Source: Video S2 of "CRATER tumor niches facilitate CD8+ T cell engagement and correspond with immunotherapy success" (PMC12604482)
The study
The authors grow melanomas in zebrafish, keep the fish alive and anaesthetised under the microscope with water flowing through the mouth, and film T cells in and around the tumour for hours.

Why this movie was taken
It is part of the basic description of T cells in tumours, here at the edge of a scale infiltrated by tumour; no treatment is described for it. The melanoma was induced by BRAF V600E with p53 and tyrosinase CRISPR in melanocytes. Blue/cyan is mitfa-driven BFP (melanocytes and melanoma cells), green is cd8a:EGFP (CD8+ T cells, but also some larger dendritic-shaped myeloid cells), red is lck:mCherry (all T cells); green and red together look yellow. Labels in the first frame mark CD8 T cells, a melanoma cell and, dashed, a 'CRATER', the authors' name for a pocket in the tumour lacking mitfa signal and lined by melanoma cells. Single panel, 3D stacks; the methods give one stack every 6-8 min. The printed clock (h:min:s) runs from 0 to about 4 h 27 min. Scale bar 100 µm.

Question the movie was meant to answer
What do CD8+ T cells and melanoma cells do at this site over several hours?

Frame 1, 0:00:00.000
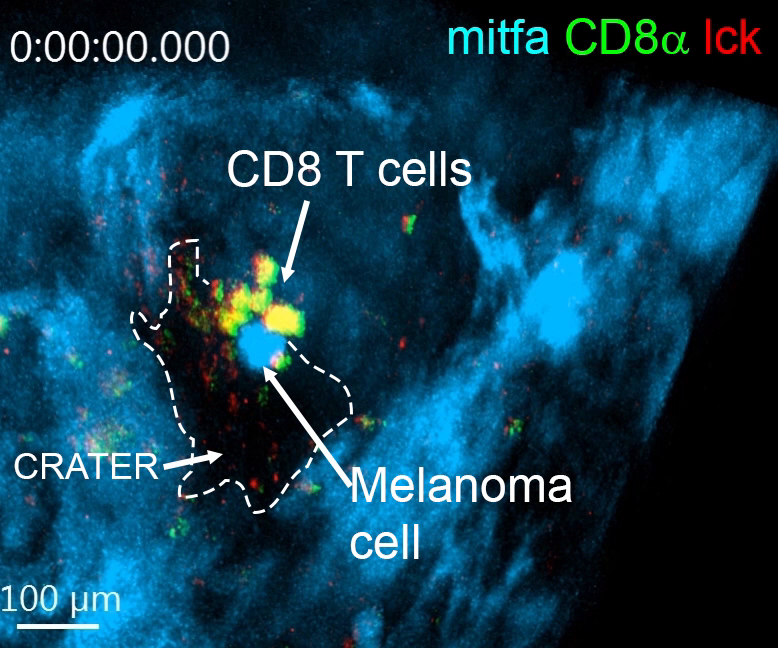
A melanoma driven by BRAF V600E is growing in the skin of a live zebrafish, and CD8+ T cells have already gathered against one of its cells at the edge of an infiltrated scale. The mitfa reporter marks pigment-lineage and tumour cells, which form a broad, uneven sheet around a crater, a pocket almost empty of mitfa signal. Cells positive for both cd8a and lck cluster at the crater's upper margin, pressed against a rounded, strongly mitfa-positive melanoma cell, with another small cell on its opposite side. The brightest body is 30-40 µm across. Lone T cells nearby also span about 20 µm, large for fish lymphocytes, so glare or the printed scale probably enlarges every cell and this body may be only a few packed T cells. Fainter lck and cd8a specks lie within the crater, and few T cells are scattered through the surrounding tumour.

In other systems, a CD8+ T cell scans MHC class I for antigen, stops when its receptor is engaged, and kills by releasing perforin and granzymes, often over repeated contacts (PMC8410835). Clustering here fits antigen recognition, but chemokine attraction or confinement could also produce it, and contact alone does not show killing. The following hours can test whether the T cells stay or move on, and whether this melanoma cell keeps its shape and mitfa signal, moves away or breaks up.

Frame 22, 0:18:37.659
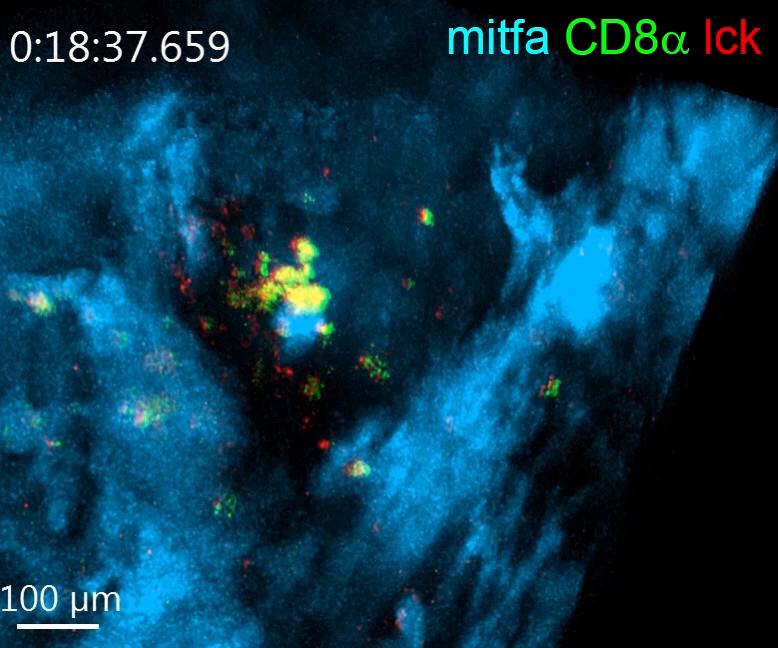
CD8+ T cells hold on to this melanoma cell through the first 19 minutes and become more closely apposed to it, which fits sustained engagement better than brief scanning. Although the whole tissue drifts, the cd8a and lck double-positive cluster moves with its target, and its largest body shifts from the melanoma cell's shoulder to across its upper face. The small T cell on the flank stays attached, and another small body with T-cell signal appears on the opposite side from about 12 minutes.

The mitfa-positive cell looks smaller, with a weaker, less regular lower edge in the last stack. It could be contracting or starting to be damaged, but overlying T cells or a focus change could look the same; it has not broken up.

Relative to the tissue, a cd8a-positive cell near the crater's rim seems to have moved roughly 60 µm toward the target, about 3 µm/min if it is the same cell. Recruitment by a local chemokine is possible, but one track cannot separate it from random crawling.

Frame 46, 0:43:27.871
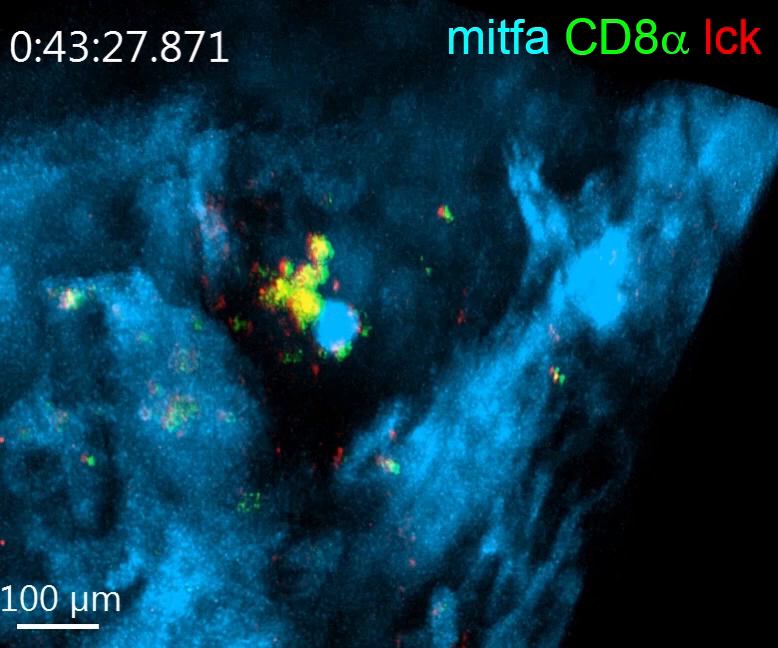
The T cells keep hold of this melanoma cell but rearrange around it, suggesting mobile contacts rather than one fixed synapse. The main cd8a and lck double-positive cluster shifts from across the target's upper face to its shoulder, while a small T cell flattens along the opposite flank by 31 minutes. By 37 minutes a double-positive body sits under the target; it may be that cell having crawled round, or a faint neighbour that moved in.

The cd8a-positive cell that had left the crater's rim keeps coming. About 100 µm from the target's centre at 19 minutes, it closes in and reaches the flank by 43 minutes, still at roughly 3 µm/min. One cell holding its course over about 130 µm for more than half an hour makes local attraction more plausible than its first steps did, but it remains a single track, and a persistent random crawl could bring it there.

The uncovered melanoma cell is about 55-60 µm across, smooth, round and strongly mitfa-positive, so its earlier apparent shrinkage was probably overlying T cells or focus. Its BFP argues against gross membrane rupture so far, but the signal is saturated, so partial loss would be hidden, and sublethal injury would be invisible with these reporters.

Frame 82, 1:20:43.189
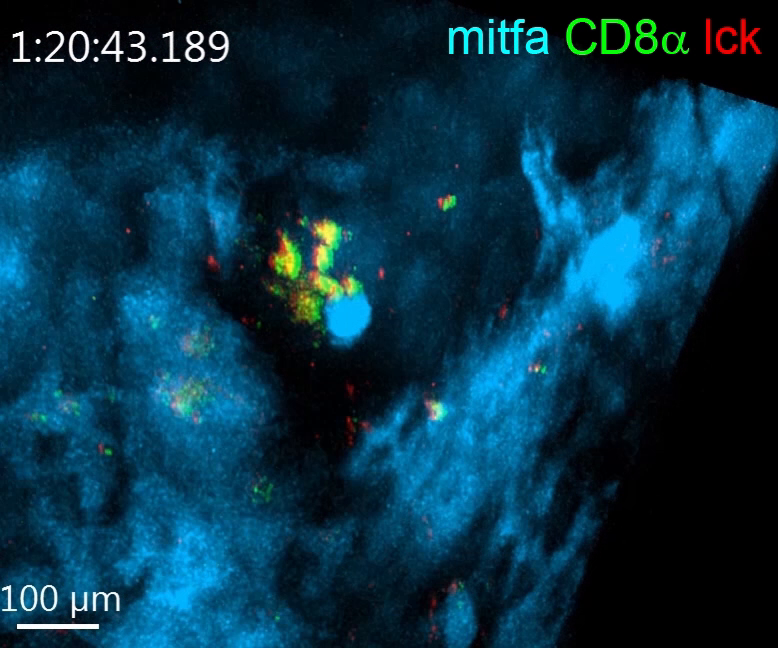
The CD8+ T cells stay in contact with this melanoma cell, but their cluster loosens into separate bodies while individual contacts turn over. The compact cd8a and lck double-positive mass at its shoulder opens into a column, an outlying body and a dimmer remnant, supporting the idea that it was several T cells, although sinking in depth could also dim it. The body under the target creeps round to the far flank by 1:02, and a faint T cell from below the cluster touches the underside by then. By 1:08 the flank body is gone and one lies on the upper face instead; the underside cell stays until 1:15 and the lower side is bare by 1:21. The flank cell may have crawled over the top, but steps of 6 minutes cannot prove identity.

The target remains round, about 55-60 µm across and strongly mitfa-positive, so prolonged contact has not visibly lysed it; weak recognition, T-cell dysfunction or slow killing could explain this.

Elsewhere, one T cell crawls about 75 µm through the mitfa-positive tumour bordering the crater, net about 2 µm/min after drift, and reaches its edge, while another barely moves, so motility differs between T cells.

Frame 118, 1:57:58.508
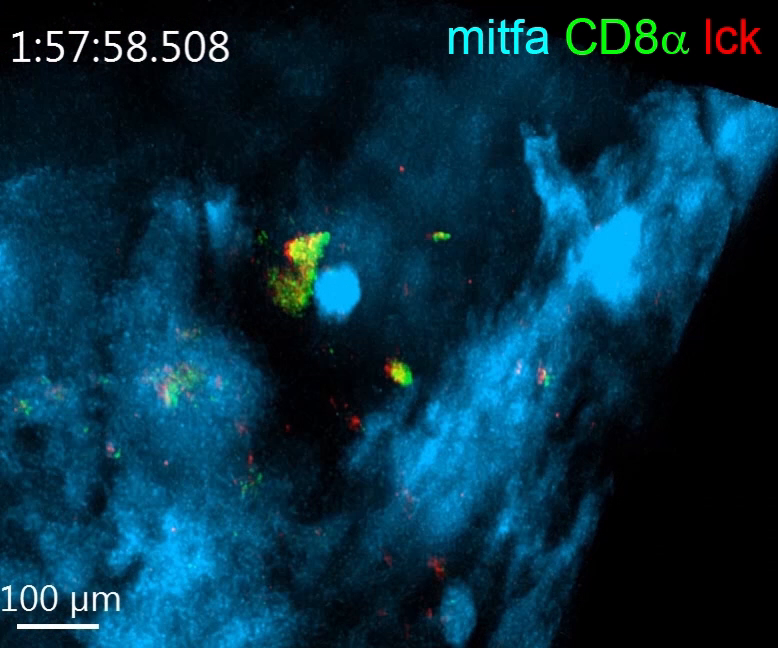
The CD8+ T cells regroup beside the melanoma cell, but fewer of them remain in view. The outlying cd8a and lck double-positive body joins the column by about 1:33, and the separate bodies then merge into a compact mass next to the dimmer one, which stays against the target's flank. The small bodies on the target's upper face are gone by 1:58, and the area of double-positive signal has about halved. A lone T cell nearby stays bright, so general fading of the reporters is unlikely. The clustered cells have probably packed together, moved to another depth or partly left, though no departure is visible.

At the crater's far margin, the T cell that had crawled through the bordering tumour leaves the mitfa-positive edge and enters the pocket at about 1.5 µm/min, so T cells can move between tumour and crater. It ends nearer the target but over 100 µm away, which is weak evidence for attraction.

The target stays rounded and strongly mitfa-positive after nearly two hours of T-cell company: still no visible lysis, though sublethal injury remains possible.

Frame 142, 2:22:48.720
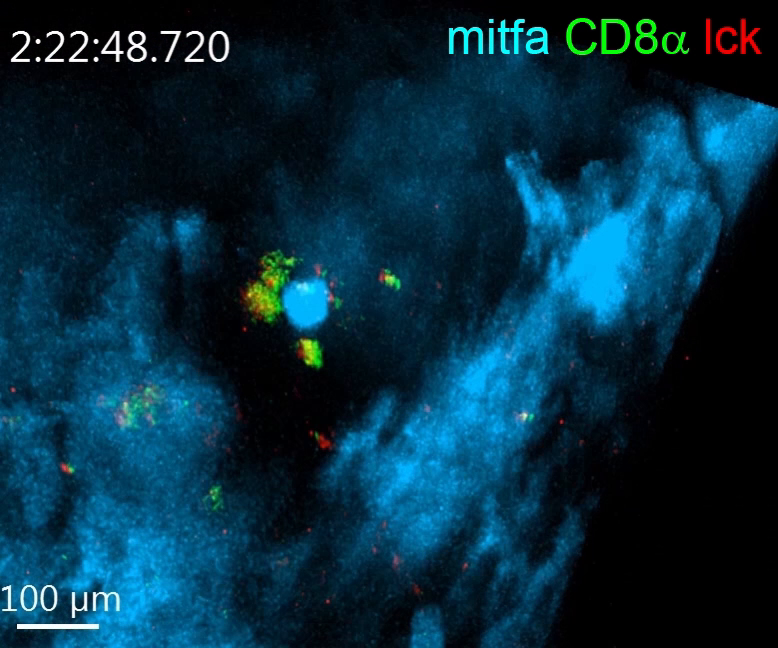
A T cell that had left the crater's far margin now crosses the pocket to the melanoma cell, which strengthens the case for attraction. This cd8a and lck double-positive cell closes from about 125 to 65 µm, centre to centre, travelling roughly 3 µm/min relative to the target, and ends just below it without clear contact. A second cell, on the opposite side, closes about 40 µm in the first 12 minutes and then lingers some 100 µm away. Local chemokine, perhaps from T cells already there, could recruit both, but the open crater may simply be an easy route.

Contacts keep turning over. A small T-cell signal appears at the target's lower edge by 2:10, on its clustered flank by 2:16 and near its top by 2:23, consistent with one cell crawling over it. Meanwhile the main cluster's bright part dims and becomes patchy, through spreading or a depth change.

The target remains round and mitfa-positive, so visible lysis has still not occurred.

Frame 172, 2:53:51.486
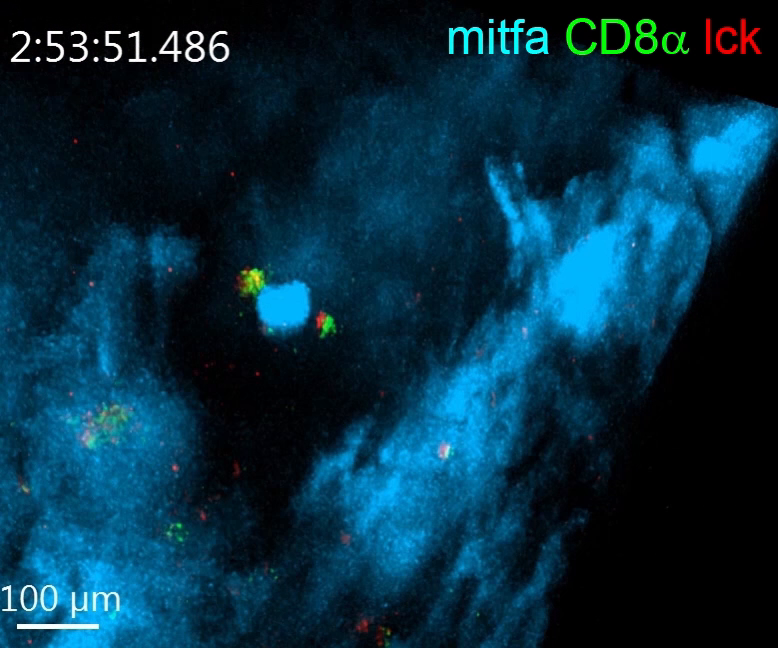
The CD8+ T cells continue to join the melanoma cell one by one, while the main cluster shrinks. By 2:29 the cell below the target is no longer separate and the cd8a and lck double-positive cluster has gained a bright lower part, so that cell probably merged with it. The second cell stays about 100 µm from the target's centre until 2:41, then closes to about 55 µm by 2:54, roughly 4 µm/min, ending at or near its edge. A pause followed by approach fits a newly sensed chemokine cue or ordinary stop-and-go crawling.

The cluster contracts from about 2:47 to a small body at the target's upper shoulder; no cells are seen leaving, so depth change or packing remains possible. One mostly lck-positive T cell leaves the crater's far edge after 2:29 and crosses the pocket at about 3-4 µm/min, but passes roughly 165 µm from the target without closing on it, then dims from 2:47. Not every T cell in the crater is drawn in.

The target looks slightly larger and more angular, perhaps because fewer T cells cover it, and keeps its mitfa signal: still no visible lysis.

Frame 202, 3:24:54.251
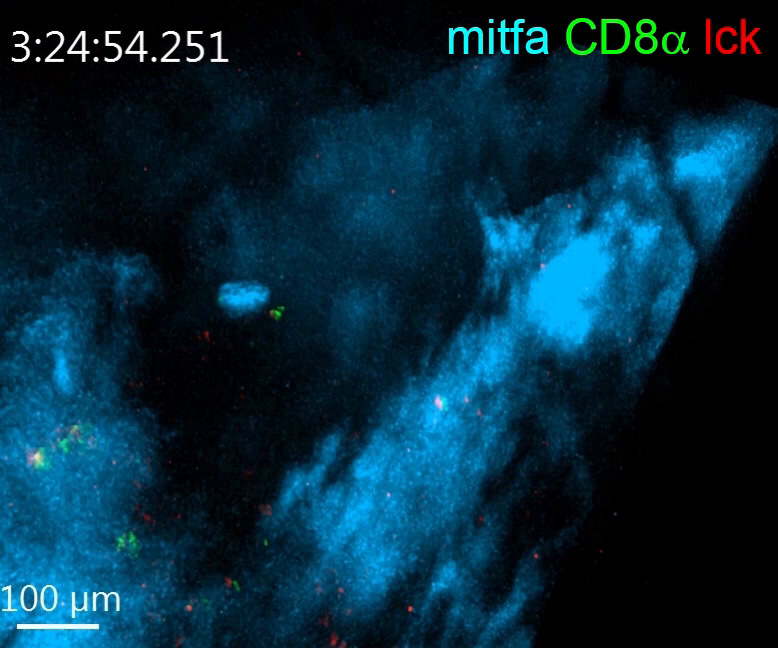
The melanoma cell changes at last after three hours of T-cell contact, but the change is not specific to it. Its mitfa-positive body loses height, from about 65 µm at 2:54 to 50 µm by 3:00 and about 32 µm by 3:25. The lower side recedes while the upper edge hardly moves, and the width holds near 67 µm until 3:19. By 3:25 its signal is dimmer and patchy, with no fragments or blebs. Slow, cumulative T-cell killing could shrink a cell and leak its BFP, but a dying cell should not lose one side only.

Tissue slipping out of the imaged volume explains more. The main cd8a and lck double-positive cluster fades over the first 12 minutes, with no cells seen leaving, and mitfa-positive tissue next to the target loses about a quarter of its signal. Tumour across the crater keeps its mitfa signal, which rules out general bleaching. T cells could also disengage from a dying cell, but that would not dim its neighbours.

The recently arrived T cell stays at the target's opposite flank, touching or nearly touching until about 3:12, then becomes small and dim just off its edge. A late hit is possible, but its fading alongside the target fits the same loss of depth.

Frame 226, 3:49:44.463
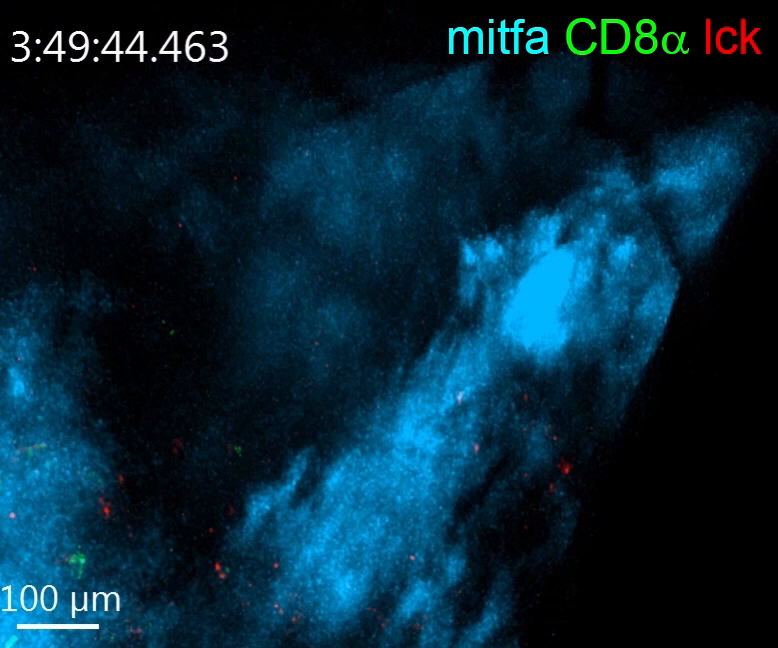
The melanoma cell disappears from view, but its death is not established. Its mitfa-positive profile shrinks and dims by 3:31, is a faint remnant at 3:37, and is gone by 3:43, with no blebs, fragments or visible engulfment. The last T cell beside it is only a speck at 3:31 and then vanishes too. Killing with BFP leakage could end this way. But target and T cells go together, and mitfa-positive tissue beside the target loses more than half its signal over the same 25 minutes, while the tumour across the crater keeps its own. That pattern favours this side of the tissue sinking out of the imaged volume.

T-cell traffic continues without the target. A cd8a and lck double-positive cell crawls from the tumour mass to the crater's margin by 3:43, about 3 µm/min after drift, then is no longer distinct. Lck-positive cells remain in the crater. An irregular, mainly cd8a-positive cell in the neighbouring tumour changes shape but barely travels, so it may be one of the labelled myeloid cells.

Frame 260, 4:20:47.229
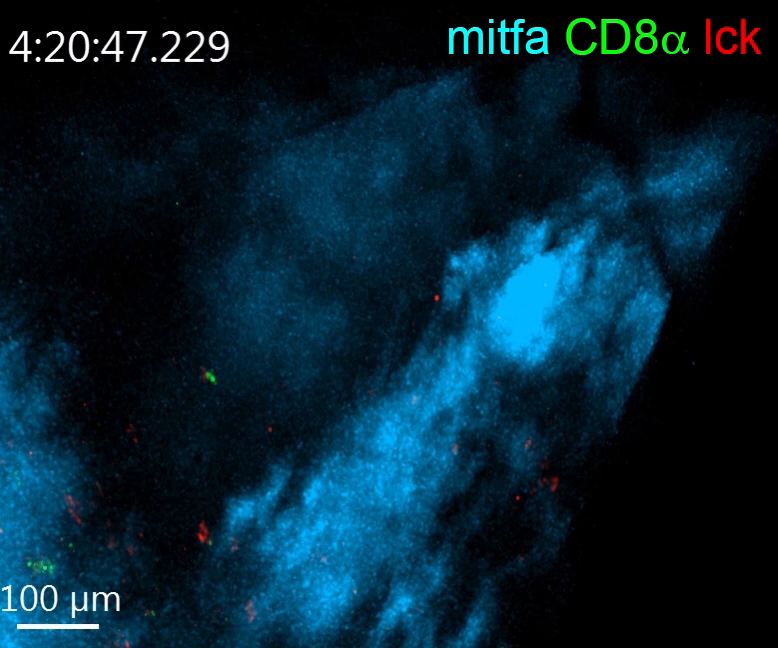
T cells keep patrolling the crater after the melanoma cell has gone from view, but the movie gives new evidence only until about 4:02. From then to 4:21 every cell, and even the background noise, is identical while the clock advances, so the last stack has been repeated, and the apparent stillness does not show T-cell arrest.

Before that, a small cell with cd8a and some lck signal becomes distinct inside the pocket at 3:56, and by 4:02 it lies about 30 µm further on after drift, roughly 5 µm/min, at or a little above the fastest earlier crawling. It may have climbed from another depth. Another cd8a-positive cell near the tumour margin vanishes, while an lck-positive body becomes prominent there; I cannot link them.

The irregular cd8a-positive cell in the neighbouring tumour looks more fragmented but stays local, still compatible with a myeloid identity.

No melanoma cell or debris reappears, so killing remains unproven; persistent T-cell engagement and contact turnover are the firmer findings.

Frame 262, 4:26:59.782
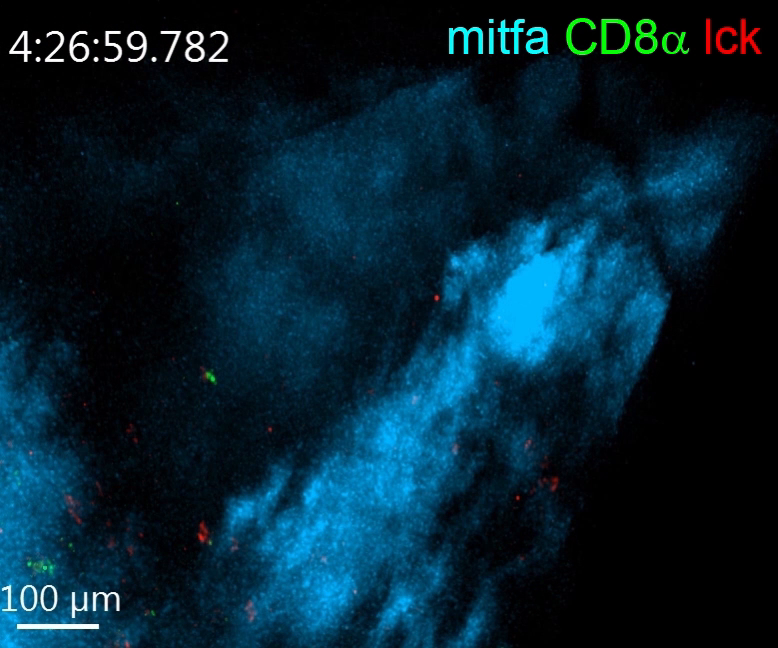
The movie gives no new information about the T cells or tumour over these last 6 minutes. Every cell, down to the isolated lck and cd8a specks, keeps the same place and shape while the clock advances, because the stack shown since about 4:02 is being repeated. Cells that crawled at 2-5 µm/min should have moved 10-30 µm by now, so the stillness should not be read as T-cell arrest or stable contact.

The biological record therefore ends near 4:02. Up to about three hours, it shows CD8+ T cells gathered around one melanoma cell, exchanging contacts and joined by others that crawled in across the crater and from the opposite side, while the target kept its mitfa signal. Local chemokine and antigen recognition may sustain this gathering, but neither was measured. The target's later disappearance is not proof of death: slow killing is possible, but sinking out of the imaged volume, which also dimmed its neighbours, fits better.

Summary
CD8+ T cells gather around one rounded, strongly mitfa-positive melanoma cell at a crater's edge and keep it company for about three hours. The cd8a and lck double-positive cluster stays beside its target despite tissue drift, but the contacts are mobile: it loosens into separate bodies by 1:20, packs together by 1:58 with about half its former area, and keeps shrinking, while small T cells appear and disappear around the target. Three other T cells approach at roughly 3-4 µm/min: one from the crater's rim by 0:43, one that leaves the bordering tumour and crosses the crater to the cluster by 2:29, and one from the opposite side by 2:54. In other systems, antigen recognition holds T cells at targets and engaged T cells draw in more through CCL3 and CCL4 (PMC7669268); both are possible here, but neither was measured. The target stays round and mitfa-positive until about 2:54, then loses height from its lower side, dims and is gone by 3:43, as its T cells and the mitfa-positive tissue beside it also fade. Lck-positive and cd8a-positive cells remain in and around the crater. After about 4:02 the last stack is repeated.

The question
The movie answers this partly. It shows clearly that CD8+ T cells stay clustered against a melanoma cell for hours, rearrange their contacts and are joined by others (0:00, 1:20 and 2:22). The melanoma cell kept its shape and a strong BFP signal through nearly three hours of contact, so no rapid lysis occurred; the signal is saturated, so partial loss would be hidden. It does not show whether the cell was killed. Target and cluster are both absent at 3:49, without visible blebs, fragments or engulfment. Neighbouring tissue dimmed with them while tumour across the crater did not, so sinking out of the imaged volume fits better than death. In a companion movie of this study, a melanoma cell with CD8+ cells beside it breaks up and leaves a labelled fragment only after about 20 hours; nothing like that is seen here. This is one cluster and one target; tumour-wide behaviour cannot be inferred. Lone T cells span 20-28 µm by the printed bar, far more than in companion movies, so sizes, and perhaps speeds, may be inflated.

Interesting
1. T cells reach the target one after another, one of them followed from the tumour, across the crater and up to the cluster. Clustered T cells may recruit others by chemokine, or the open pocket may guide them. Confidence is moderate for the approaches, low for the cause. Comparing many tracks with random walks, then blocking chemokine receptors, would test this.

2. The target survives visibly for almost three hours in T-cell company. In mouse melanoma, most single CD8+ T-cell contacts are not lethal and damage adds up over repeated hits (PMC8410835), so the survival could reflect slow, cumulative damage, weak antigen presentation or dysfunctional T cells. Confidence is high that no gross lysis was visible, low for the reason. Calcium and caspase reporters in melanoma cells, plus deeper stacks, would separate sublethal hits, death and drift.

3. A mostly lck-positive cell crosses the crater without closing on the target (2:29-2:47), while an irregular, mainly cd8a-positive cell stays local in the tumour (3:49-4:02). The first may be a non-CD8 T cell, the second a myeloid cell presenting antigen. Confidence is low because the signals are faint. Adding CD4 and myeloid reporters and tracking each class would test it.

